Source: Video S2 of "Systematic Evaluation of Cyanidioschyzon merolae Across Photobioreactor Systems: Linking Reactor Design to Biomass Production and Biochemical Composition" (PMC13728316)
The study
The authors compare unicellular, heat- and acid-tolerant red microalgae and a cyanobacterium in several photobioreactors and in microfluidic chambers, measuring growth and biomass composition.

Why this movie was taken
To follow division behaviour and growth at single-cell resolution. Cells, most likely G. javensis 074G, sit in a shallow chamber (1.72 µm high) at 42°C under continuous white light (30 µE), ambient CO2 and constant medium flow. Single panel: phase contrast (grey) overlaid with fluorescence (red; excitation 514/30 nm, emission 561 and 629/56 nm). No added dye or reporter is described, and the paper does not say what the red signal reports; it is probably pigment autofluorescence. One frame per hour, 0 to 216 h. Scale bar 2 µm per the video legend (the related figure gives 3 µm for G. javensis).

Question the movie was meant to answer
How do these cells grow and divide over time, and what happens to their shape and number?

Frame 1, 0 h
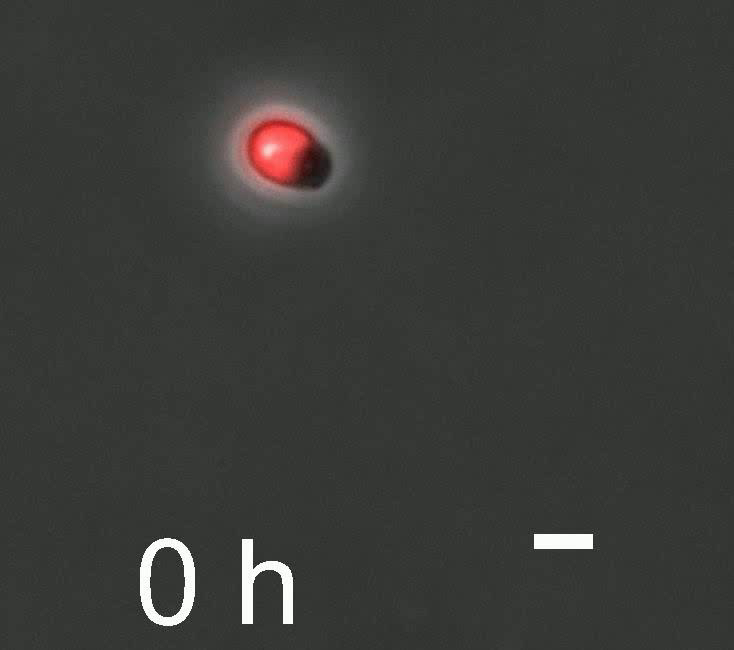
The system is a single unicellular red alga, most probably *Cyanidioschyzon merolae* as the file is captioned, held in a chamber 1.72 µm high while medium flows past at 42°C in constant light. The clock does not decide the species, because the paper's companion movie of *Galdieria javensis* also runs 216 h, and it starts with a round, walled cell quite unlike this one. *C. merolae* cells are oval, 1.5 to 3.5 µm long, lack a wall, divide in two and hold one cup-shaped plastid, one mitochondrion and a few small vacuoles (PMC13353863). Phycobilisomes on the plastid's thylakoids pass light energy to chlorophyll, and photosynthesis supplies carbon for growth.

At the start the cell is alone and undivided, with no septum or furrow visible. It is a slightly tapered oval, roughly 3 by 2 µm by the legend's scale, which fits that species. Its plastid fills most of the cell and fluoresces strongly, probably from phycocyanin, since the emission band lies below chlorophyll's main peak. The dark cap at the narrower end lacks pigment and probably holds the nucleus, mitochondrion and other cytoplasm. The cell looks intact and pigmented, consistent with a young cell before growth, though one frame cannot show whether it is active.

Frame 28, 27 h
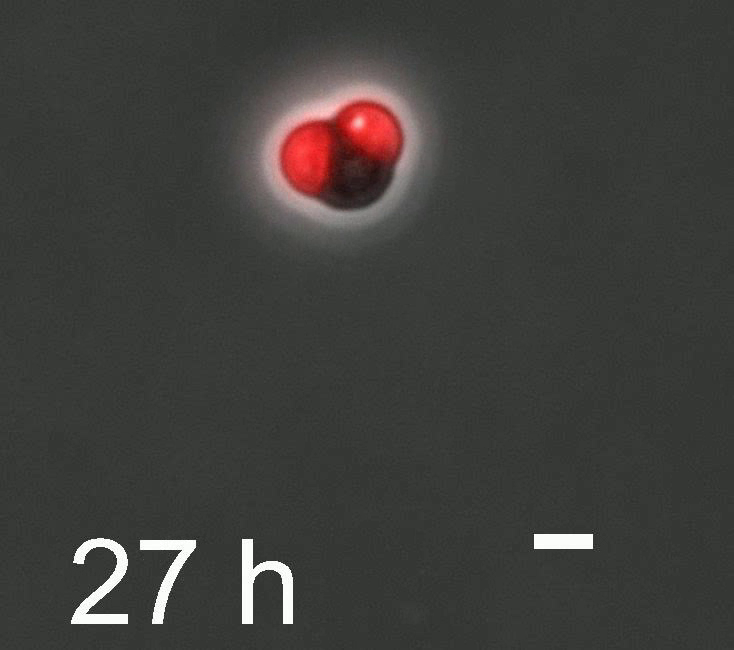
The cell has grown and then begun dividing, with its plastid splitting before its cytoplasm. For about 9 h the unpigmented cap enlarges and the cell elongates, with a waist beside the plastid. From 14 to 22 h cap and plastid broaden until the cell is round, about 3.5 µm across by the legend's scale, probably from photosynthesis-fuelled synthesis and water uptake, though squeezing in the shallow chamber may widen it.

Division comes quickly: the plastid is still single at 24 h, indented at 25 h and two by 26 h, and at 27 h each plastid fills its own bulge beside a shared pigment-free body with no visible septum. In *C. merolae*, FtsZ and dynamin rings pinch the plastid before mitochondrion, nucleus and cell divide, giving this heart shape. Here nuclear state is unseen.

An outline that bulges around each plastid, with no visible mother wall, is what wall-less *C. merolae* should show, and unlike the *Galdieria* of the companion movie, whose cell stays a smooth sphere while it divides inside its wall.

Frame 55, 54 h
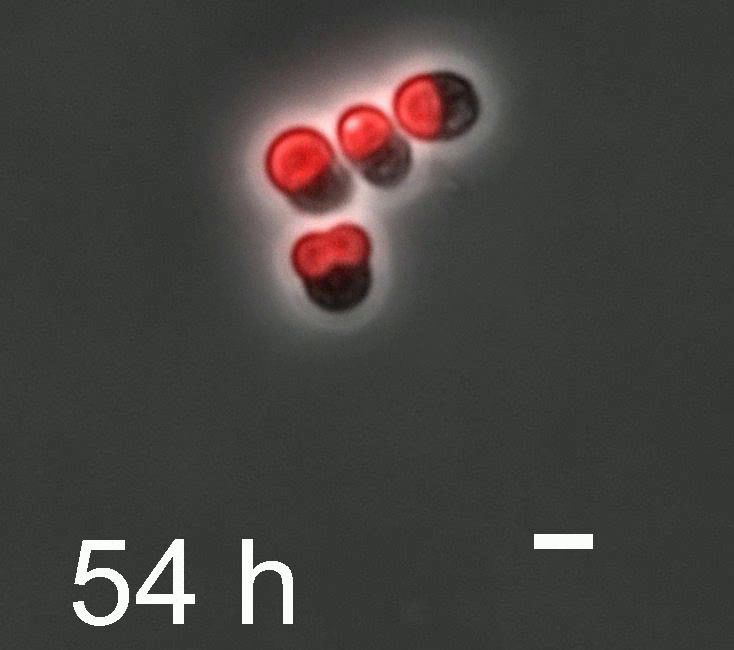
The algae are proliferating by repeated binary fission, one cell becoming two by 28 h, three by 42 h and four by 48 h, with each daughter inheriting one plastid. The founder parts only about 2 h after its plastids became distinct. Plastid division again comes first. One daughter has two plastids by 35 h and separates at 42 h, while its sister's plastid is two-lobed at 37 h and two by 39 h, and separates at 48 h. The sisters thus separate several hours apart, as expected if each cell sets its own timing in constant light, and the lag before separation is much longer than the founder's.

The pigment-free body splits last, probably while the mitochondrion and nucleus, unseen here, are partitioned. The new daughters enlarge modestly and stay strongly fluorescent, so growth and pigment synthesis probably keep pace with division. By 54 h the lowest cell's plastid is notched, probably starting a third round, although a similar lobing at 40 h rounded up without dividing.

Two rounds of pairwise separation, with no batch release or shed wall, strengthen the case for *C. merolae*.

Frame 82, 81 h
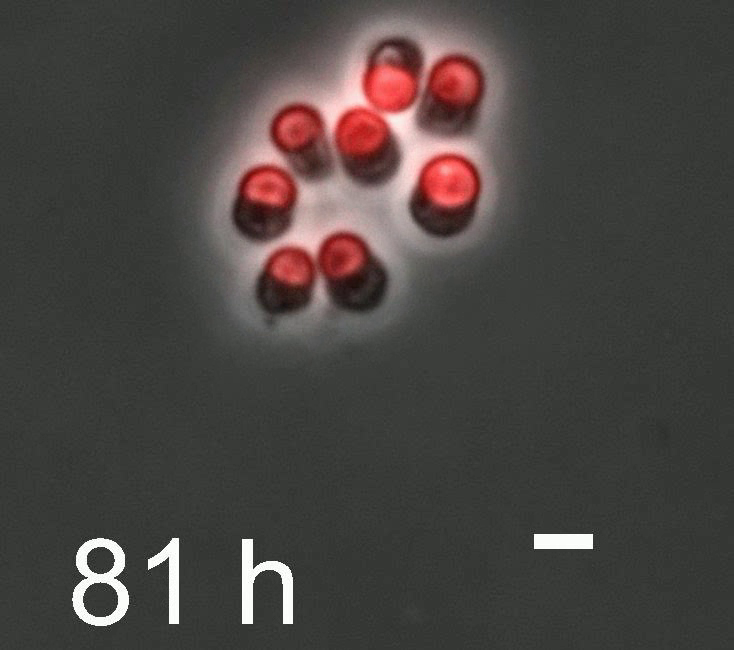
The algae have completed a third round of binary fission, going from four cells to six by 63 h and eight by 71 h, with one plastid per daughter and no batch release. The plastid notched at 54 h did go on to divide: it was two by 55 h and the lowest cell's daughters parted at 61–62 h, while its left-hand neighbour split its plastid at 58–59 h and separated by 63 h. The other two cells kept enlarging; their plastids became distinct at 67 and 69 h and their daughters were apart at 70 and 71 h. One of these went from a broad, indented but still joined plastid to two separate cells in about 3 h, so growth takes far longer than division itself.

Newborns are small and pinched between plastid and pigment-free body, most clearly on the left at 63–72 h, then become compact ovals by 76–81 h. Probably cytoplasm refills the neck as cortical tension rounds the cell, a flexibility that again favours wall-less *C. merolae*. Several newborns fluoresce less than their undivided neighbours, probably because a halved plastid holds less pigment, though focus may contribute. No fourth round is visible yet, so the cells are probably regrowing first.

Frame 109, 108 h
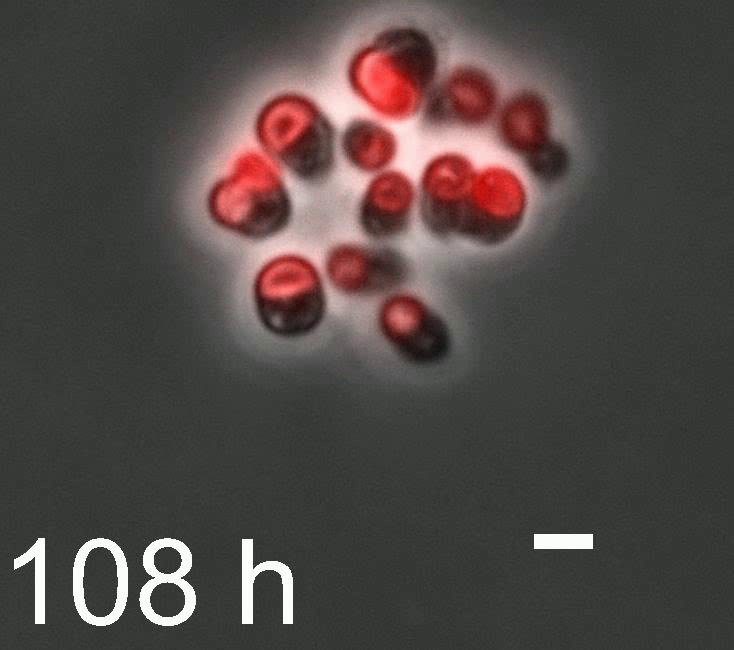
The algae are well into a fourth round of binary fission, now less synchronous: eight cells have become at least eleven, with another pair still in contact and one more cell dividing. The central cell's plastid is two-lobed by 88 h and its daughters are apart at 92 h. The lower-right cell has two plastids by 98 h and parts at 102–103 h; the upper-right cell has two by 99 h and parts only at 107 h. The left cell has reached the two-lobed stage by 106 h.

Three of the largest cells at 81 h entered division early, while smaller ones, such as the upper-left cell, are still enlarging. This suggests size-dependent commitment, as known in other algae, though the lower-right cell shows size is not the only factor.

Division time also varies. The right-hand cell has had paired plastids since about 91 h, yet its halves still touch at 108 h, with a notch in the pigment-free material beneath them, so cytokinesis may be slow or finished daughters may simply adhere. The earlier estimate of about 3 h therefore does not hold for every cell. Newborns again look small, dimmer and sometimes necked, supporting *C. merolae*.

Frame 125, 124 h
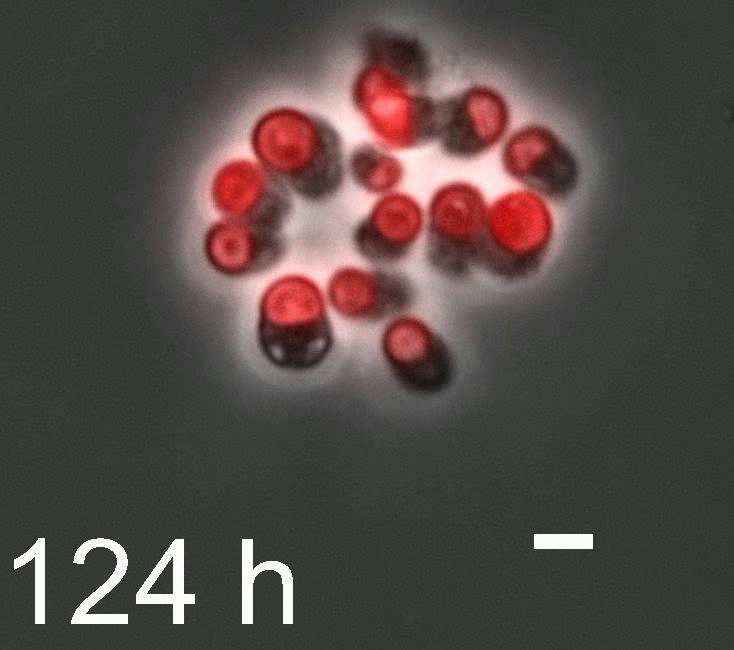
The algae are near the end of the fourth round of binary fission: six of the eight third-round cells have produced or are producing two daughters, giving about 14 plastid-bearing units. The left cell's plastid lobes have parted by 113 h, and by 124 h each daughter has its own pigment-free body.

The top cell still has one broad, bright plastid at 116 h. By 121–124 h its pigment-free material lies in two masses and its plastid looks two-lobed, so late cytokinesis is probable, although overlap hides the boundary. It was the largest cell at 108 h but divided late, which weakens the earlier idea of a common size threshold.

The right-hand pair now shows two pigment-free bodies with a notch between them, favouring adhering daughters over stalled cytokinesis. The upper-right newborns have broadened and brightened, probably through renewed pigment synthesis, while the small central newborn has barely grown. The upper-left and lower-left cells remain undivided, the latter still lengthening.

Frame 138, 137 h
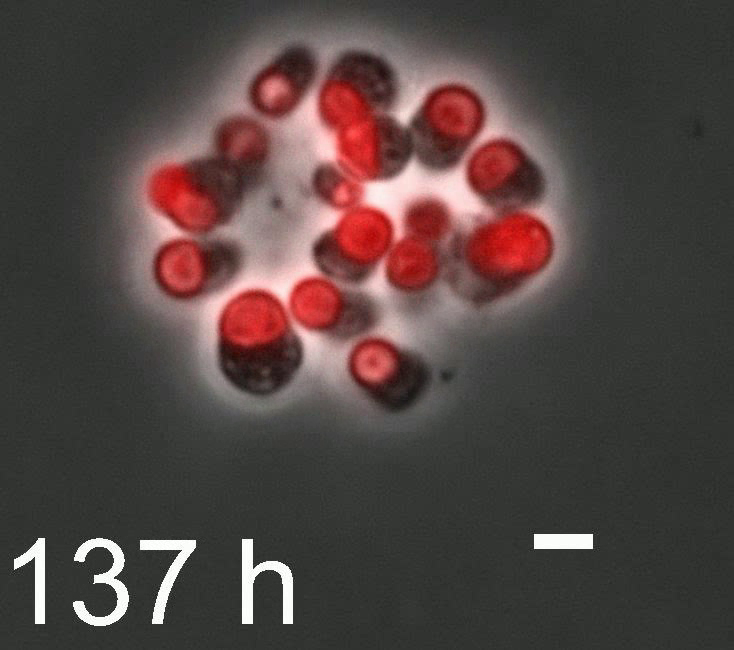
The algae are now overlapping rounds of binary fission: the upper-left cell finishes its fourth round while others begin a fifth, giving about 15 cells with 16 distinct plastids. The upper-left cell grew for some 60 h, yet its single plastid at 126 h was two-lobed by 128 h and its daughters were apart by 133 h, so commitment sets the tempo more than division itself does.

The left-hand member of the right pair goes from one plastid at 133 h to two small ones by 135 h, and its partner's plastid looks two-lobed by 137 h. This supports the view that the pair were separate, adhering cells. The upper of the two left daughters, separate only since about 124 h, also becomes two-lobed, while its smaller sister lags, possibly through unequal inheritance or resources.

The top pair now shows two bodies with a boundary, confirming division. The large lower-left cell enlarges its granular pigment-free body but keeps one plastid, so size alone evidently does not trigger fission.

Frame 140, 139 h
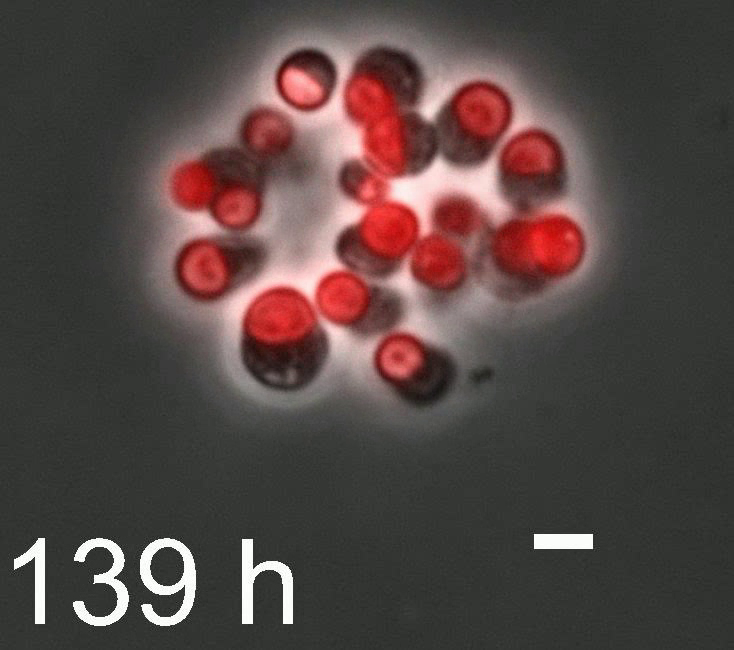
Two more cells in the fifth round have now split their plastids while each keeps what looks like a shared pigment-free body, so plastid division again precedes cytokinesis. In the left cell, the joined lobes of 137 h are distinct by 138 h and separated by a gap at 139 h. In the right-hand cell, a broad plastid resolves into two overlapping discs, confirming the lobing suspected earlier. The neighbouring cell whose plastid split by 135 h still holds its two small plastids close together, with no visible boundary. About 15 cells thus hold about 18 plastids. Nuclear and mitochondrial division, unseen here, is probably under way or imminent.

The upper-left newborn, apart from its sister since about 133 h, changes from an elongated cell to a round one within an hour and then stays round, its plastid spanning about half the cell. Its projected area changes little, so turning or rounding under cortical tension is likelier than growth. Such abrupt reshaping suits a wall-less cell.

The large lower-left cell still has one plastid, so it remains uncommitted to visible division.

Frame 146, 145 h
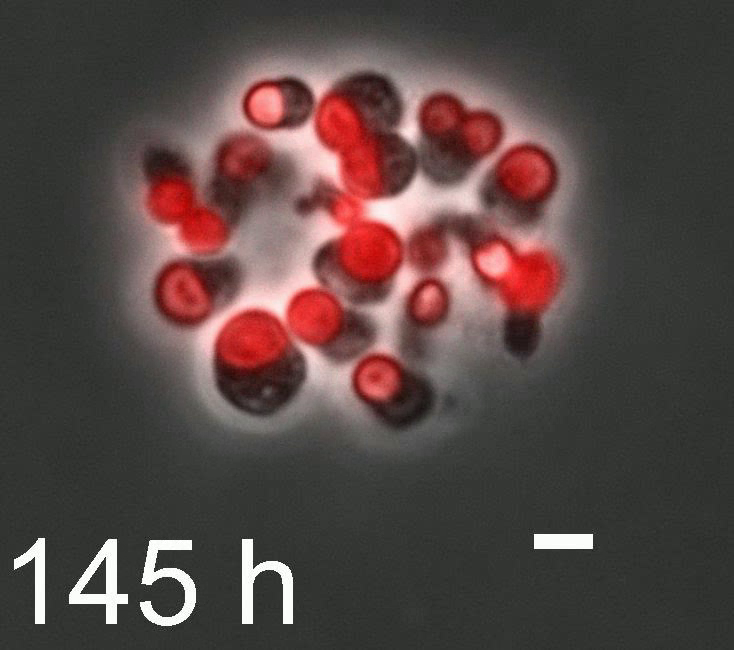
Three fifth-round cells have finished cytokinesis while a fourth has just divided its plastid, giving about 18 cells with 19 plastids. The small cell left of the right-hand one parts first: at 140 h one of its two plastids pulls away and becomes pear-shaped, and by 141–142 h the other shows its own dark cap on the far side. In the left cell, the daughters sit beside their pigment-free material until 142 h, then lie end to end at 143 h, plastids touching and caps pointing apart. The right-hand cell separates similarly between 144 and 145 h. Final severing of the cytoplasmic bridge probably frees the daughters to swing round, so abscission looks abrupt after hours of preparation.

The upper-right cell's plastid broadens at 141 h, is indented by 142 h and is two discs by 144 h above an apparently shared body, consistent with a plastid-division ring constricting.

The upper-left newborn looks elongated again from 141 h, so its earlier rounding was probably mostly rotation. The small central cell's pigment-free part becomes ragged with a dark bleb from 142 h, perhaps from damage, though tilting is possible. The large lower-left cell keeps one plastid.

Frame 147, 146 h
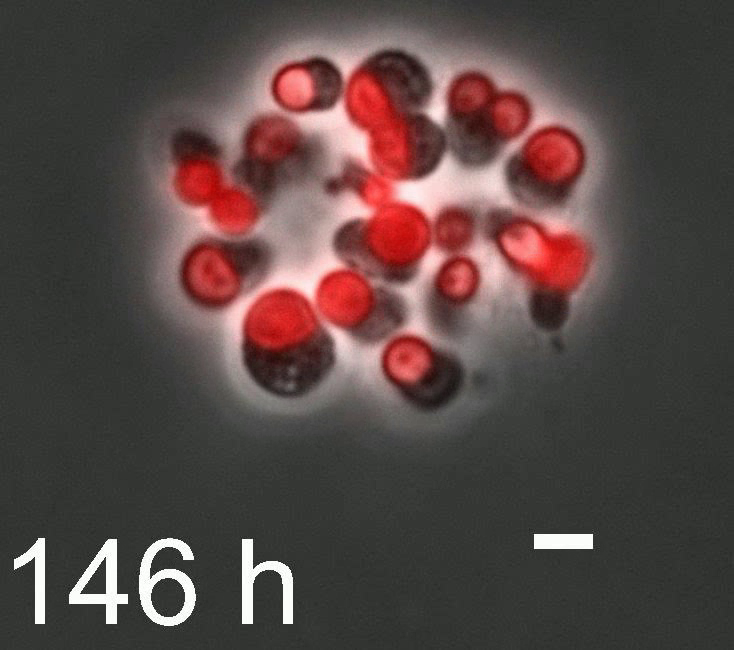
The system spends this hour on reshaping after division, with no new plastid split or completed cytokinesis, leaving about 18 cells and 19 plastids. The clearest change is in the right-hand pair that separated by 145 h. The daughter nearer the colony centre had a pigment-free part drawn out into an arc reaching toward the small dim neighbour. By 146 h the arc is gone, leaving a compact cap behind a plastid that looks longer and broader. An hour is too short for that much growth, so the cell has probably pulled in its cytoplasm and turned, showing more of its plastid. The dim neighbour may also have tilted its own cap out of view. Its sister's plastid still touches it, and a small speck now lies beyond the sister's cap, possibly a shed cytoplasmic fragment or just debris.

The upper-right cell keeps two plastids above one apparent body, about 2 h after they became distinct, so cytokinesis again lags plastid division. The large lower-left cell still has a single plastid.

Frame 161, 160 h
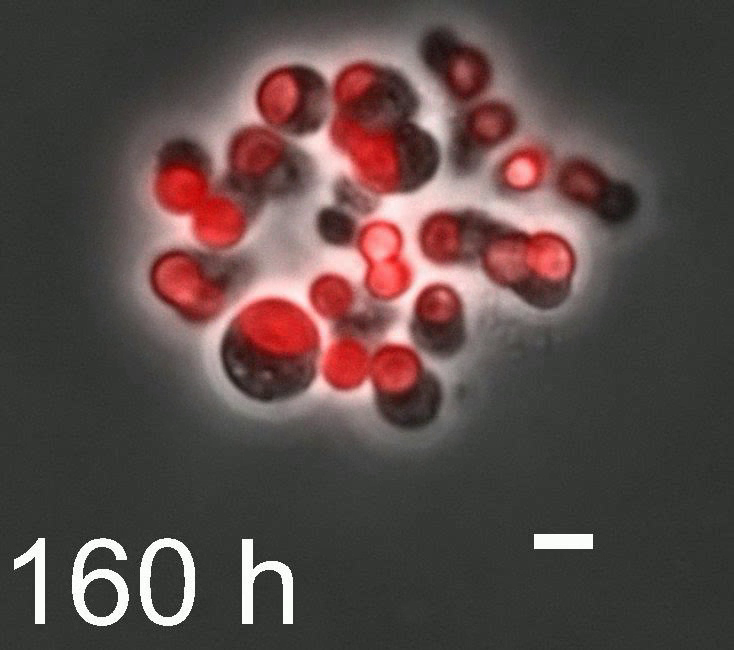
The fifth round is now spreading through the colony, and one cell has died. Three more cells complete cytokinesis, giving about 20 living cells with perhaps 23 plastids. The upper-right cell separates at about 154 h, some 10 h after its plastids became distinct. In the central cell and the one at the right edge, each plastid splits within about 3 h (148–151 h), but the right-edge daughters part only at 156 h and the central ones at 157–158 h. They again part abruptly, probably at final abscission.

The lower-centre cell's plastids move apart by 154 h, though its cytoplasmic boundary is unclear. The upper member of the top pair has probably split its plastid too, and the left cell's is two-lobed by 160 h.

The small central cell loses its fluorescence between 150 and 151 h, leaving a pale remnant. It probably lysed and leaked its pigment, so its ragged bleb from 142 h was damage rather than tilting. The large lower-left cell still enlarges slightly around one plastid.

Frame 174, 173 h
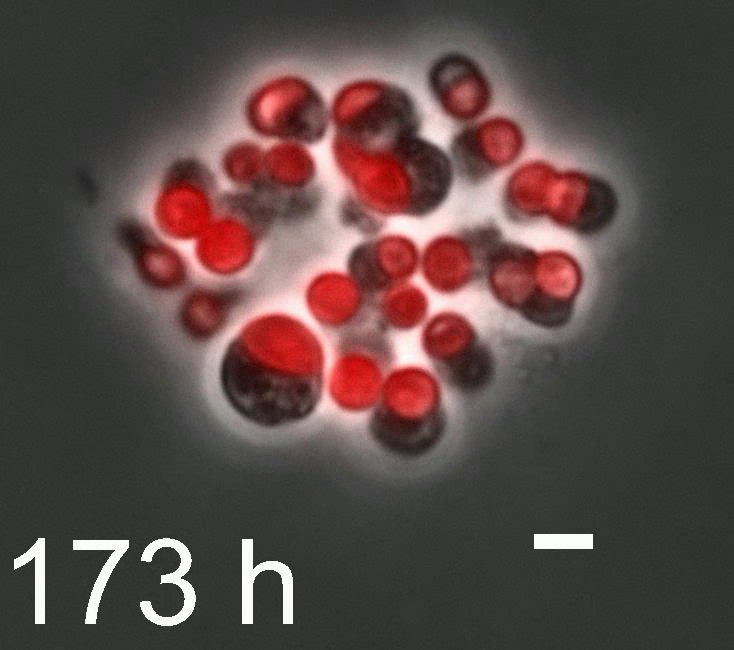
The colony adds one division and one plastid split while its recent newborns regrow, giving about 21 living cells and 24 plastids. The left cell's plastid lobes, still joined at 160 h, are distinct by 164 h, and its two small, dim daughters are apart by 169 h. The cell beneath the upper-left one keeps a single plastid until 169 h, looks two-lobed by 171 h and has two discs above a blurred, apparently shared body by 173 h, so cytokinesis should still lie ahead.

Newborns from 155–158 h become more compact. The uppermost right one changes from plastid and cap joined by a waist to a short oval. In the centre, a dark body set apart at 160 h ends up snug against a plastid, so it was probably a newborn's cap, pulled in along a thin bridge. The central daughters' brightness fades, more likely from tilting or focus than pigment loss.

The lower-centre plastids enlarge, but their cytoplasmic boundary stays unclear. The large lower-left cell still holds one plastid, perhaps because its cell cycle is arrested.

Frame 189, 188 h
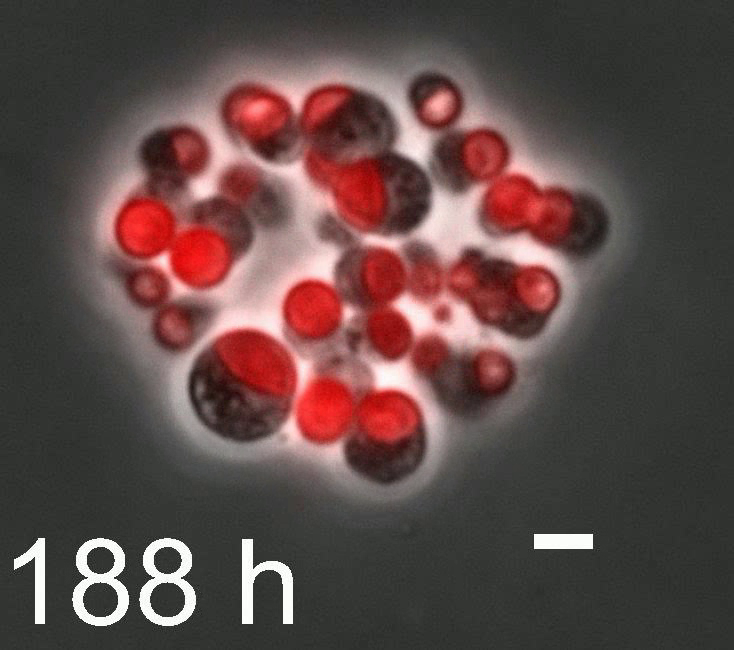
The fifth round continues with three divisions reaching separate cells and two plastid splits, giving about 24 living cells and 26 plastids. The cell beneath the upper-left one, whose plastids were already distinct at 173 h, separates between 177 and 178 h. One daughter moves outward beside the left-hand pair, again as expected if abscission abruptly frees it. The lower-centre cell's uncertain division is now resolved: each plastid has its own pale pigment-free body, with a boundary between them by about 183 h.

The centre-right cell's plastid broadens by 180 h and is two by 182 h. By 185 h the body they shared is gone and a small dark cap sits beside one of them, so the daughters have probably parted. They are unusually small, and at 186 h one looks dim and ragged. A small fluorescent body about half a micrometre across appears beside this cell at 181 h, before the plastid is clearly two, and lies free by 187–188 h. The cell may have shed pigmented material as it divided, and a daughter may be damaged, though tilting may add to the dimming. The lower-right cell's plastid is lobed at 183 h and split by 186 h, its daughters still apparently sharing cytoplasm. The large lower-left cell swells slightly around one undivided plastid.

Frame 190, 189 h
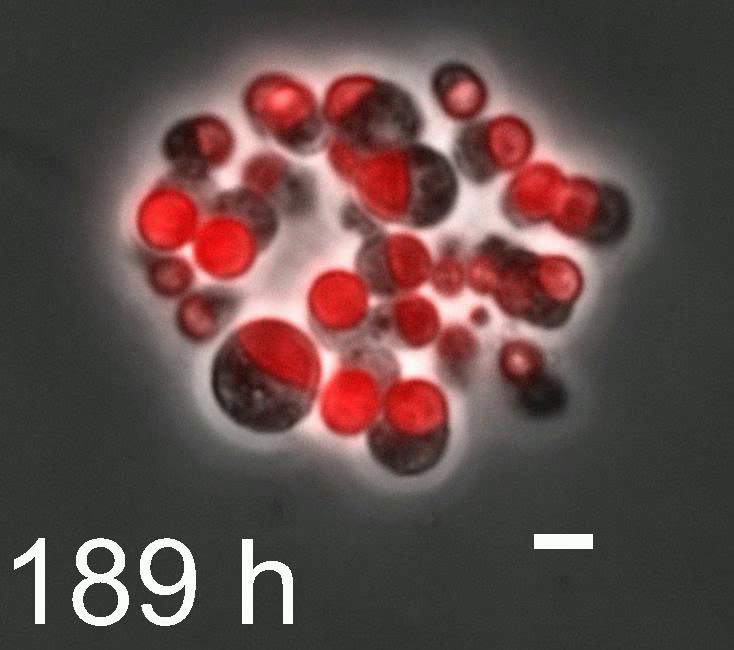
The lower-right cell completes cytokinesis, bringing the colony to about 25 living cells with the plastid count still near 26. At 188 h its two plastids flanked one dark, apparently shared body. By 189 h a clear gap separates them, and each has its own pigment-free part: the outer daughter's is a compact dark cap pointing away from its sister, the inner daughter's a faint one. The plastids themselves have hardly moved relative to their neighbours, so probably the cytoplasm parted and rounded up once the last bridge was cut. This comes only about 3 to 4 h after the plastids became distinct, against some 10 h in the upper-right cell, so the lag before abscission varies widely.

The small fluorescent fragment has drifted outward relative to nearby cells and dimmed, as expected of loose, decaying cell material. The damaged centre-right daughter looks unchanged. The large lower-left cell keeps one plastid and the same size; only the granules in its pigment-free body have rearranged.

